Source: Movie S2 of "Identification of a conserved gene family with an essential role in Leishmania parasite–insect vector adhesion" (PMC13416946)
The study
The authors study proteins of the flagellum of Leishmania mexicana, a parasite carried by sand flies. They delete the gene for one protein, KIAP4, and compare parental, deletion mutant and add-back parasites in culture and in the gut of female Lutzomyia longipalpis sand flies.

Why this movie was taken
It is the parental (control) member of a set of three, one per parasite line. Flies were fed blood containing log-phase promastigotes, kept at 26 °C with sugar solution, and dissected on day 9 after the blood meal. The movie shows a dissected thoracic midgut, in a single panel. It appears to be transmitted light, with no fluorescent marker visible; the parental line carries a red flagellar membrane marker (SMP1::mCherry), which does not appear to be imaged here. The caption calls it a real-time observation. No clock, scale bar or labels are visible in the first and last frames, and the frame interval is not stated.

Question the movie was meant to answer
At this late time, are parasites present in the thoracic midgut, and if so how many, where are they, and how do they move?

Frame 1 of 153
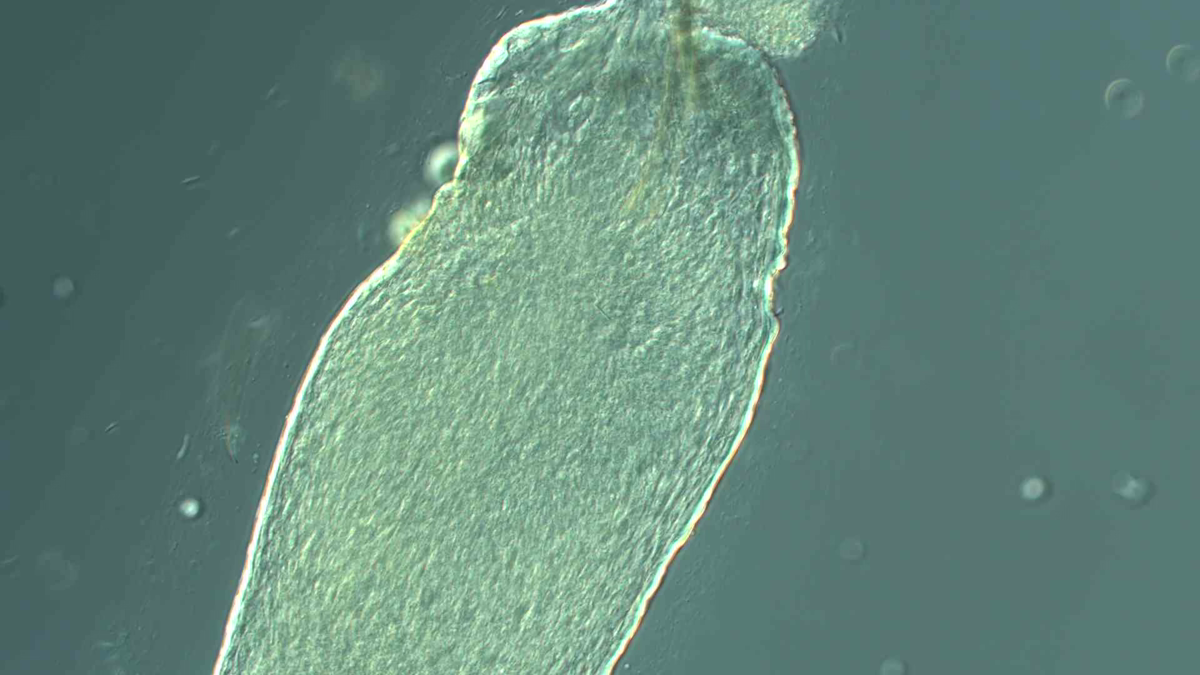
This is the thoracic midgut of a female sand fly, a tube of epithelium wrapped in thin muscle that leads forward to the cardia and the stomodeal valve, the gateway to the foregut. *Leishmania mexicana* lives here as promastigotes, slender cells pulled along by a single anterior flagellum. In work on sand fly infections, parasites first multiply in the abdominal midgut, leave once the blood remnants are passed, and swim forward; by about day 9 they crowd behind the valve, embedded in a secreted gel, and some become infective metacyclics. Forward colonisation is thought to depend on motility, so this parental line sets the benchmark for the KIAP4 deletion mutant.

The gut is distended and its wall is intact, narrowing at a rounded end where brownish, probably cuticular, strands enter; I take this as the cardia and valve region. From there back, fine, elongated grains lie tightly packed, many roughly along the gut axis, which suits a lumen crammed with promastigotes. Wall cells and muscle fibres overlie it and could add to the texture, so a count is not possible. A few slender bodies outside may be escaped parasites. Only the coming frames can show whether the grains swim.

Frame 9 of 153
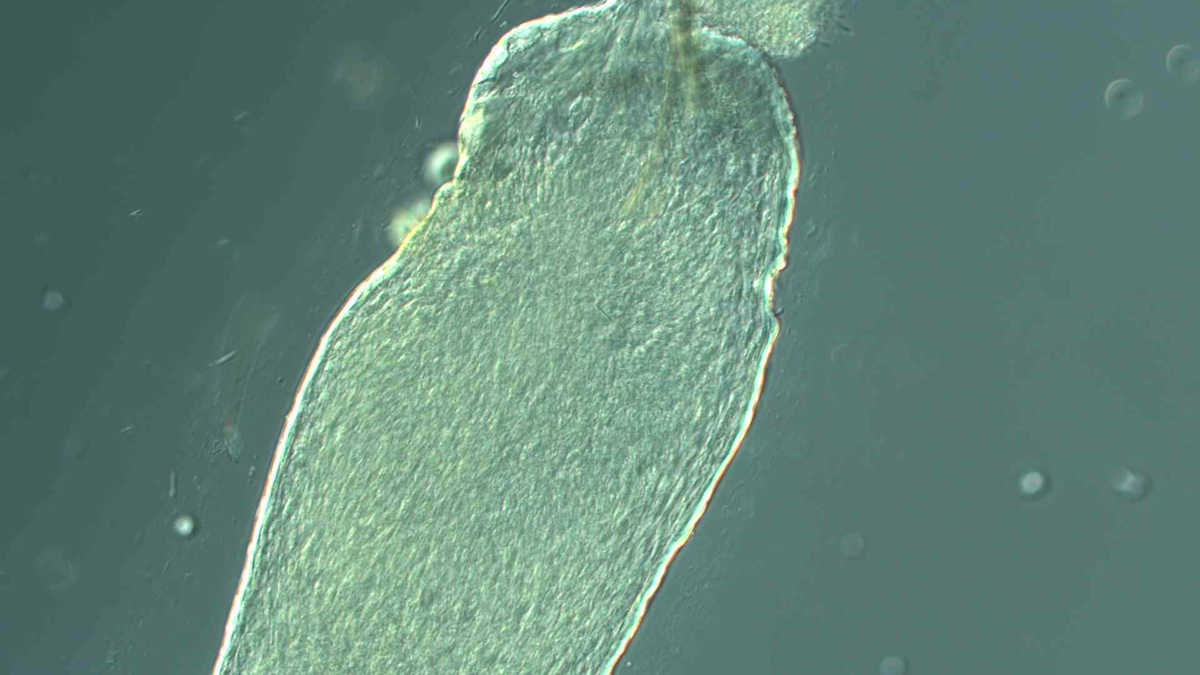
The slender bodies outside the gut now behave like live promastigotes, while the packed lumen holds still. Rounded cells or droplets beside the wall drift slowly together toward the rear of the gut, so the fluid itself is probably flowing. Two slender bodies also travel rearward, about twice as far, and one swings its long axis and bends as it goes; flow that varies with depth could explain that speed. A third, smaller body edges toward the gut, against the sideways drift, and for this one flagellar propulsion, in which the beating flagellum pulls the cell body along, is the better explanation. The flagella themselves are not resolved yet. These parasites probably leaked out at dissection.

Inside, the gut keeps its outline, with no visible peristaltic wave, and the same grains stay in the same places with the same axial alignment. The wall is sharply in focus, so the focal plane probably cuts through the lumen. If the grains are promastigotes, crowding and perhaps gel hold them almost immobile. In earlier work, parental parasites in such guts could not move freely and lay embedded in secreted gel (PMC11322530).

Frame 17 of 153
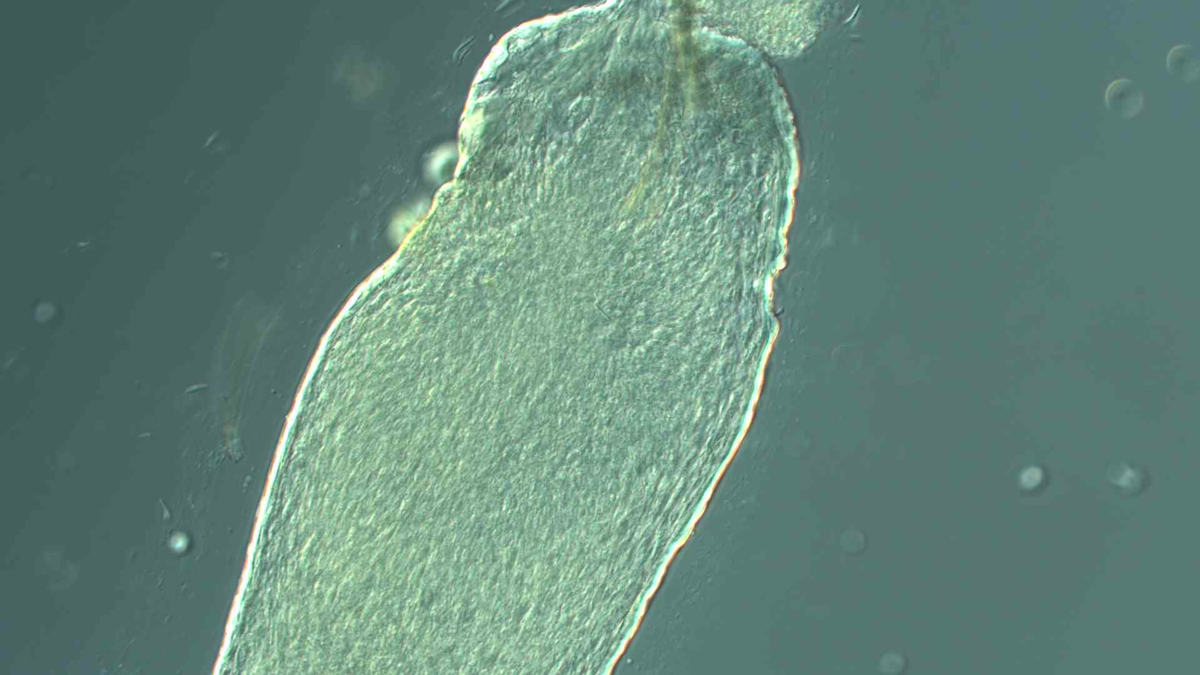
The escaped promastigotes keep turning in their own ways, and one holds a course against the flow. The smaller cell still moves toward the gut while the fluid carries rounded bodies outward and rearward, turning steep and then flat again. One longer cell bows, swings its long axis across its path, and moves outward and rearward about two to three times as far as the rounded bodies near it, but small particles near the gut also outpace those bodies, so faster flow may carry much of it. A third, beside a droplet, travels little farther than the droplet but tilts, so it is mostly carried. In other work the Leishmania flagellum pulls with one beat and turns the cell with a second, asymmetric beat (PMC7595685); such switching would fit, though no flagellum is resolved.

The rounded bodies on the opposite side of the gut creep slightly forward, so the rearward drift is local flow. Two slender bodies appear there beside the tissue outside the valve region, probably more escaped parasites.

The midgut wall holds its shape without a contraction. Inside, the packed grains keep both their alignment and their places, so I see no jostling.

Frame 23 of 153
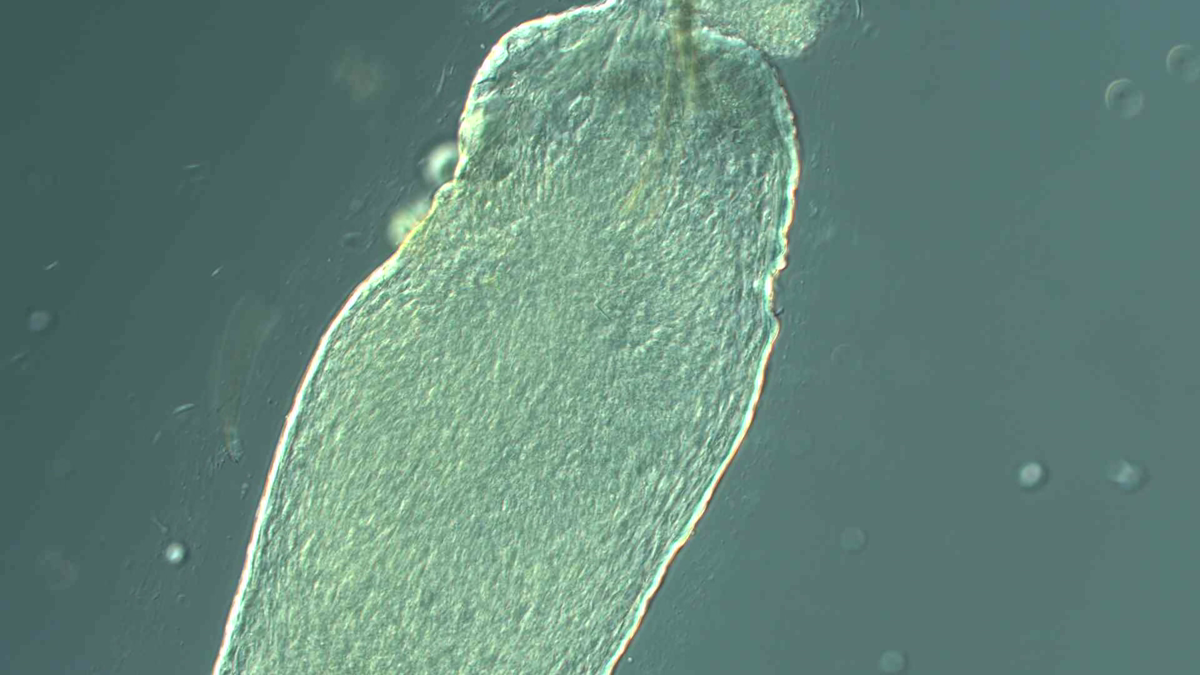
The escaped promastigotes keep changing posture, and the smaller cell keeps heading toward the gut against the sideways drift. Rounded bodies beside the gut drift rearward and slightly outward by a similar small amount, while a slender cell farther out goes about three to four times as far along the drift and turns from lying nearly flat to a steep tilt; swimming or faster flow at its depth could explain it. Another, nearer the wall, shortens to a bright compact spot and then reappears as a rod with its tilt reversed. It has probably swung partly end-on and out again, rotating in depth as a cell steered by its beating flagellum would. The parasite beside the small droplet mostly travels with it, so not every displacement is swimming.

On the opposite side the rounded bodies are almost still, supporting local flow rather than movement of the whole preparation.

The midgut shows no contraction. Its packed, axially aligned grains remain individually recognisable in place, with no stream toward the valve; this fits parasites held fast by crowding or gel.

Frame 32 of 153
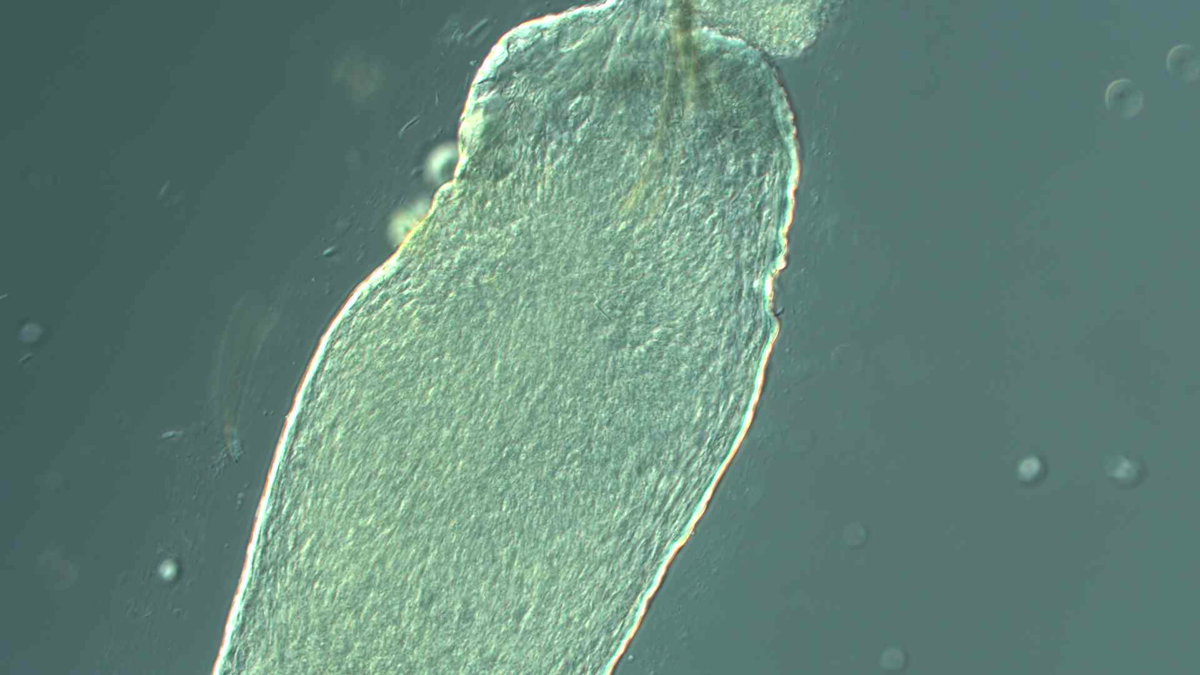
The escaped promastigotes part company with each other, and two of them now work toward the gut. The smaller cell reaches the longer cell nearer the wall and slips alongside it, going gutward while the longer one is carried rearward and outward. Another small cell, beside a rounded body farther out, also creeps toward the gut while that body drifts outward. Such divergence within one patch of fluid is best explained by flagellar propulsion and steering. The longer cell shows a thin extension at its leading end, probably its flagellum, as expected for a cell pulled from the front, although most of its path follows the drift.

The slender cell farthest from the gut flattens its steep tilt and travels about four times as far as nearby rounded bodies, reaching the edge of view. Another shrinks to a spot and fades, so it has probably turned end-on or left the focal plane.

Across the gut, rounded bodies creep slightly forward again, consistent with local flow.

The midgut wall does not contract, and the grains in the packed lumen keep their places, with no stream toward the valve.

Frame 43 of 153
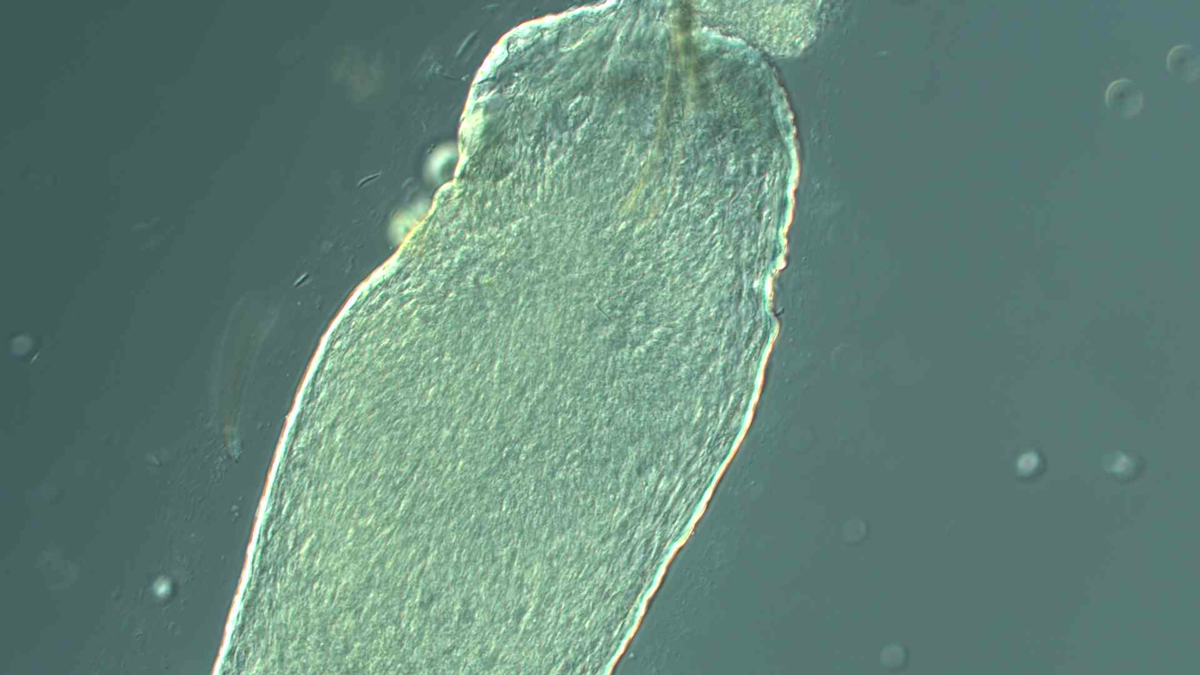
The smaller escaped promastigote has crossed the longer cell's path and comes out on its gutward side, the best evidence so far for self-propulsion, because the fluid around it drifts the other way. It then grows faint beside the curved tube, probably trachea. The small outlying cell also still works toward the gut. Across the gut, a slender cell comes into focus beside the valve region and moves outward and forward several times faster than the distant rounded bodies there, changing its apparent length as it goes. It is probably swimming too.

The parasite just outside the wall behind the valve flips repeatedly between shallow and steep tilts while moving rearward and outward up to twice as far as the nearby droplet. Passive tumbling in steady flow would more likely turn a rod one way than back and forth, so its flagellum is probably beating, but its smooth path follows the drift and faster flow may carry much of it. The longer cell by the curved tube rocks, then fades as it turns or leaves focus.

The wall does not contract, and the packed luminal grains stay in place.

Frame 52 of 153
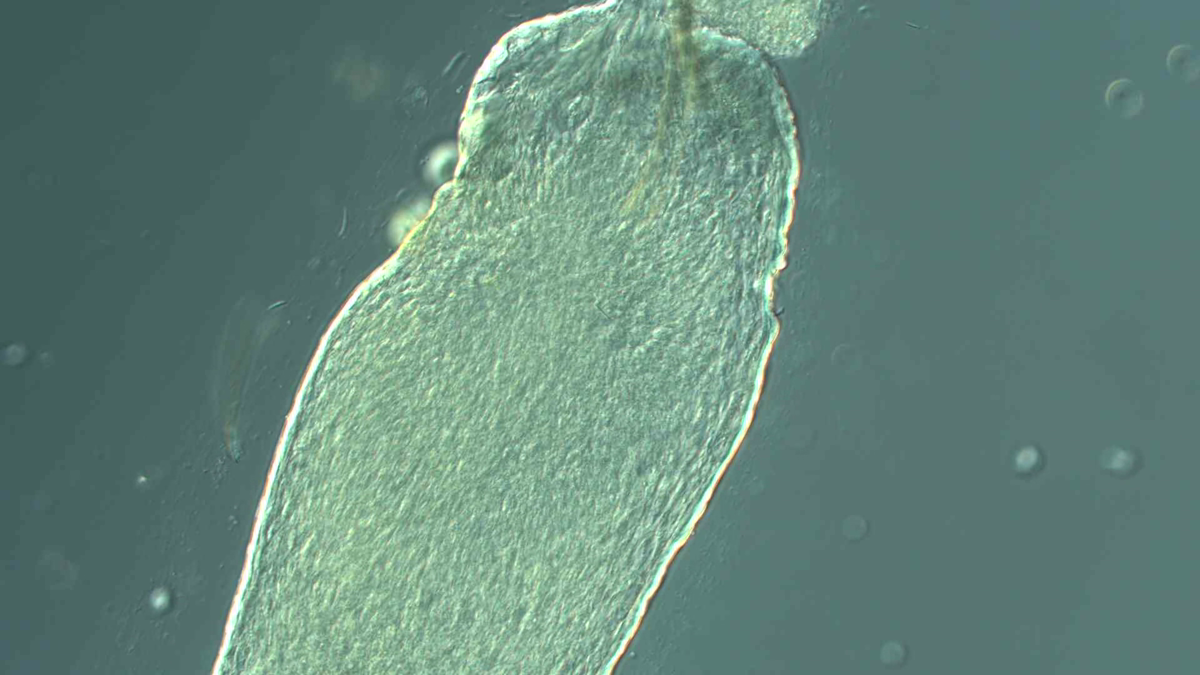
One escaped promastigote across the gut now swims clear of the valve region, apparently flagellum first. The slender cell keeps moving outward and forward, several times faster than the rounded bodies there, and a thin process extends from its leading end; this is probably the flagellum pulling the body, the usual arrangement in Leishmania. Its tilt changes from moment to moment on the way.

On the other side, a small, faint cell emerges on the gutward side of the curved tube and moves toward the wall and forward, against the drift. It is probably the smaller cell that had passed the longer one. The small outlying cell also heads gutward while the rounded body beside it drifts outward and rearward, then fades, probably leaving focus.

The parasite outboard of the curved tube shrinks to a bright spot, lengthens into a faint rod, then becomes a spot again, so it has probably swung end-on twice; tumbling in sheared fluid could do the same. The cell nearer the wall rocks while following the drift.

The packed midgut shows neither a wall contraction nor any rearrangement of its grains.

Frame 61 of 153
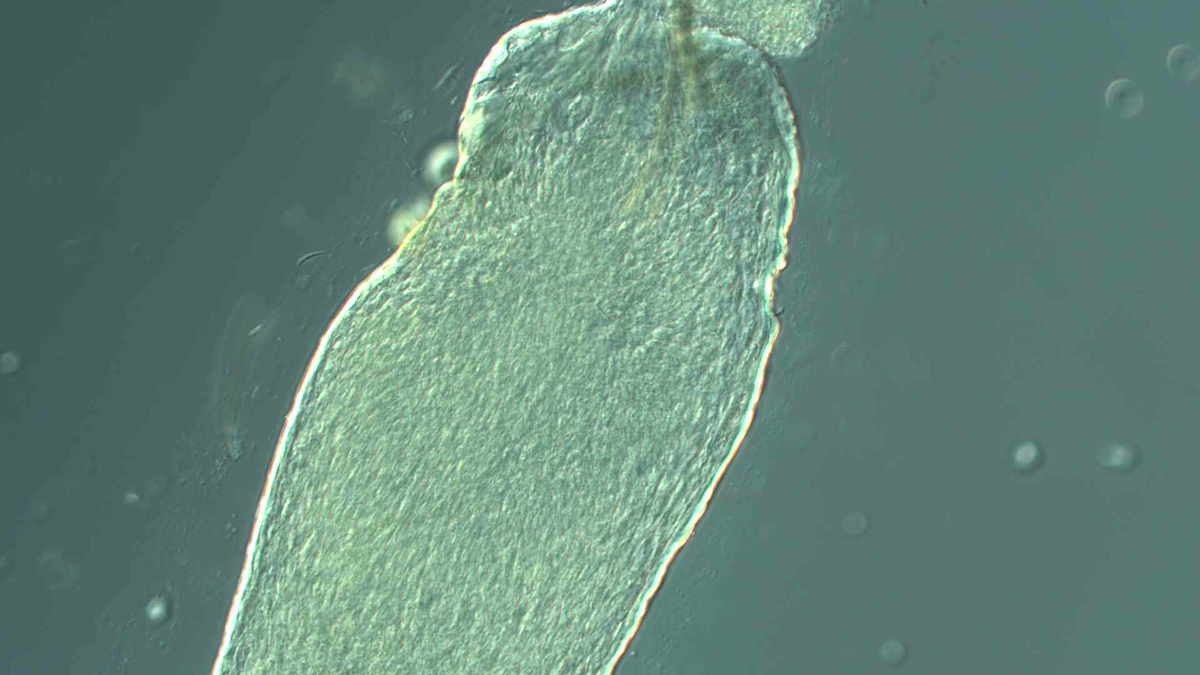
The escaped promastigotes keep bending and reorienting, and one just behind the valve region does so most clearly. It starts steep and curved, bows one way as it tilts over, straightens, and ends lying shallow and bowed the other way. A reversing bend suggests a beating flagellum working on a flexible body. It goes about four times as far as the rear droplet, but a rounded body beside it also goes about twice as far, so flow is faster here and much of the travel may be passive.

The small faint cell inside the curved tube keeps moving toward the wall and forward, against the drift, and is now the clearest swimmer on this side. The parasite by the tube keeps a fairly constant tilt while following the drift. The one farther out flickers between a bright spot and a faint short rod, probably rotating in depth again.

Across the gut, the swimmer leaves view ahead of the valve region, its thin process still leading, while rounded bodies only creep forward.

The midgut wall does not contract, and its packed grains stay where they were.

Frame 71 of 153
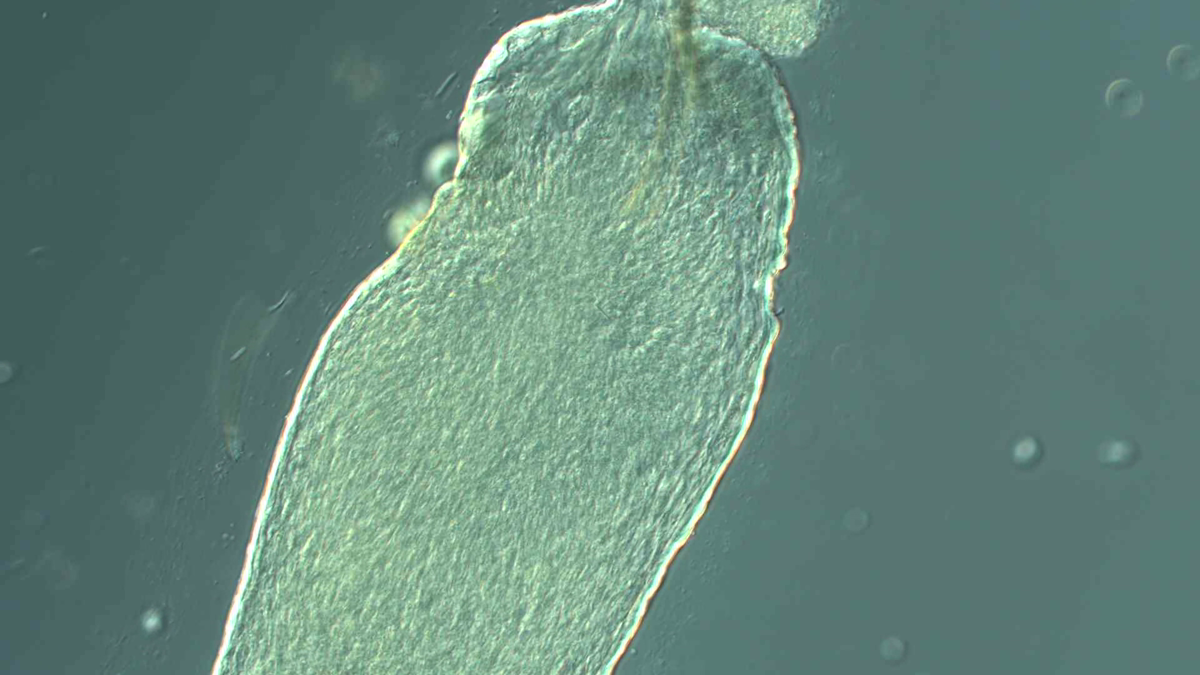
The escaped promastigotes now show their best evidence of active bending. The bowed cell behind the valve region swings upright, curves first one way and then the other, and ends tilted and slightly wavy. Shear in the fluid can turn a stiff rod, but repeated reversal of its bend is better explained by a beating flagellum and a flexible, microtubule-supported body. Its smooth rearward and outward path, about four times that of the rear droplet, may still owe much to local flow.

The small cell inside the curved tube provides the better case for travel. It goes on toward the wall and forward while nearby particles pass it rearward, flexing as it nears the epithelium.

The parasite by the curved tube flattens slowly, stays flat, then swings quickly to a steep tilt. The cell farther out spreads into a faint disc, probably leaving focus.

Two slender bodies beside the wall near the valve lie parallel and barely move; they could be neighbours or a dividing cell.

The midgut wall does not contract, and the packed lumen keeps its axial alignment with its grains in place.

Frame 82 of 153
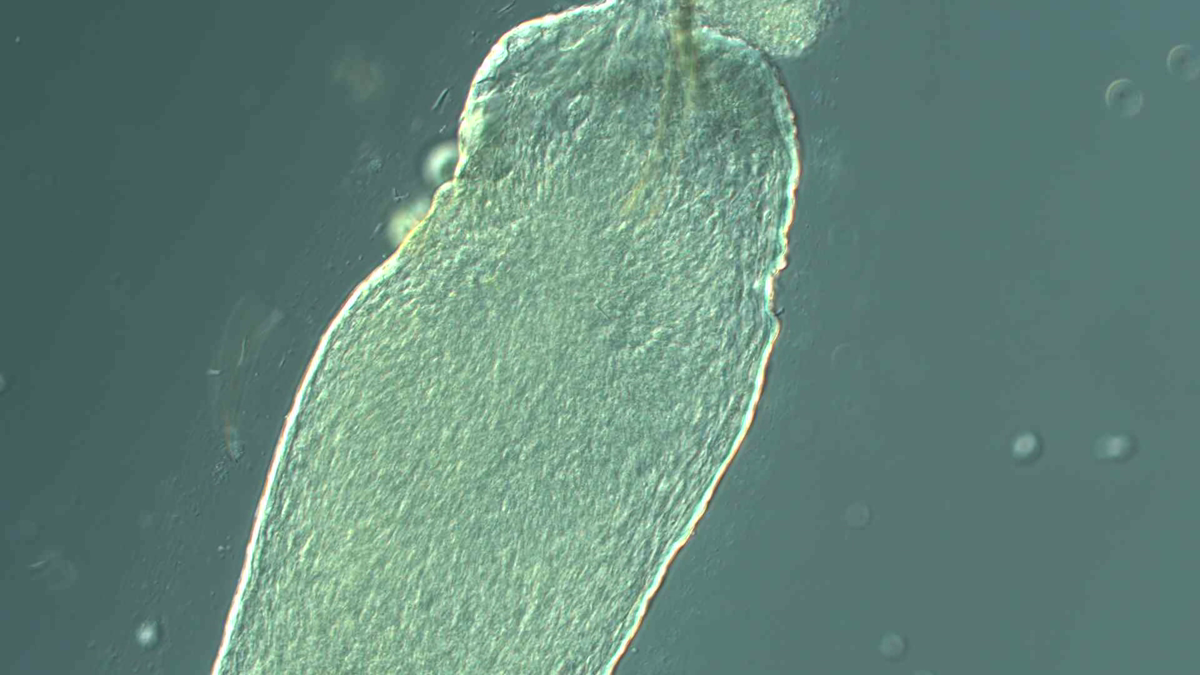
The small escaped promastigote that has been swimming against the drift reaches the midgut wall. It moves the last stretch forward and inward, turns into a bright spot beside the epithelium, probably end-on, and then fades. If it is the same cell followed from the start, it has covered about eight lengths of the longest escaped cells against the flow. Nothing shows it attaching or entering; it may simply have left focus. Another short slender cell passes close by in the opposite direction, going rearward and outward with the fluid.

The cell that had reversed its bend now crosses the region of the curved tube, lies shallow and bowed, then swings nearly upright with a slight curve, which again suggests a beating flagellum. The neighbour farther out drops quickly from tilted to almost flat, then keeps that angle; rods in shear can also rotate in brief flips and long pauses, so this is weaker evidence of steering.

The parallel pair near the valve drifts about as far as the rear droplet. Far outside, faint paired rods edge toward the gut.

The wall shows no contraction, and the packed lumen shows no rearrangement.

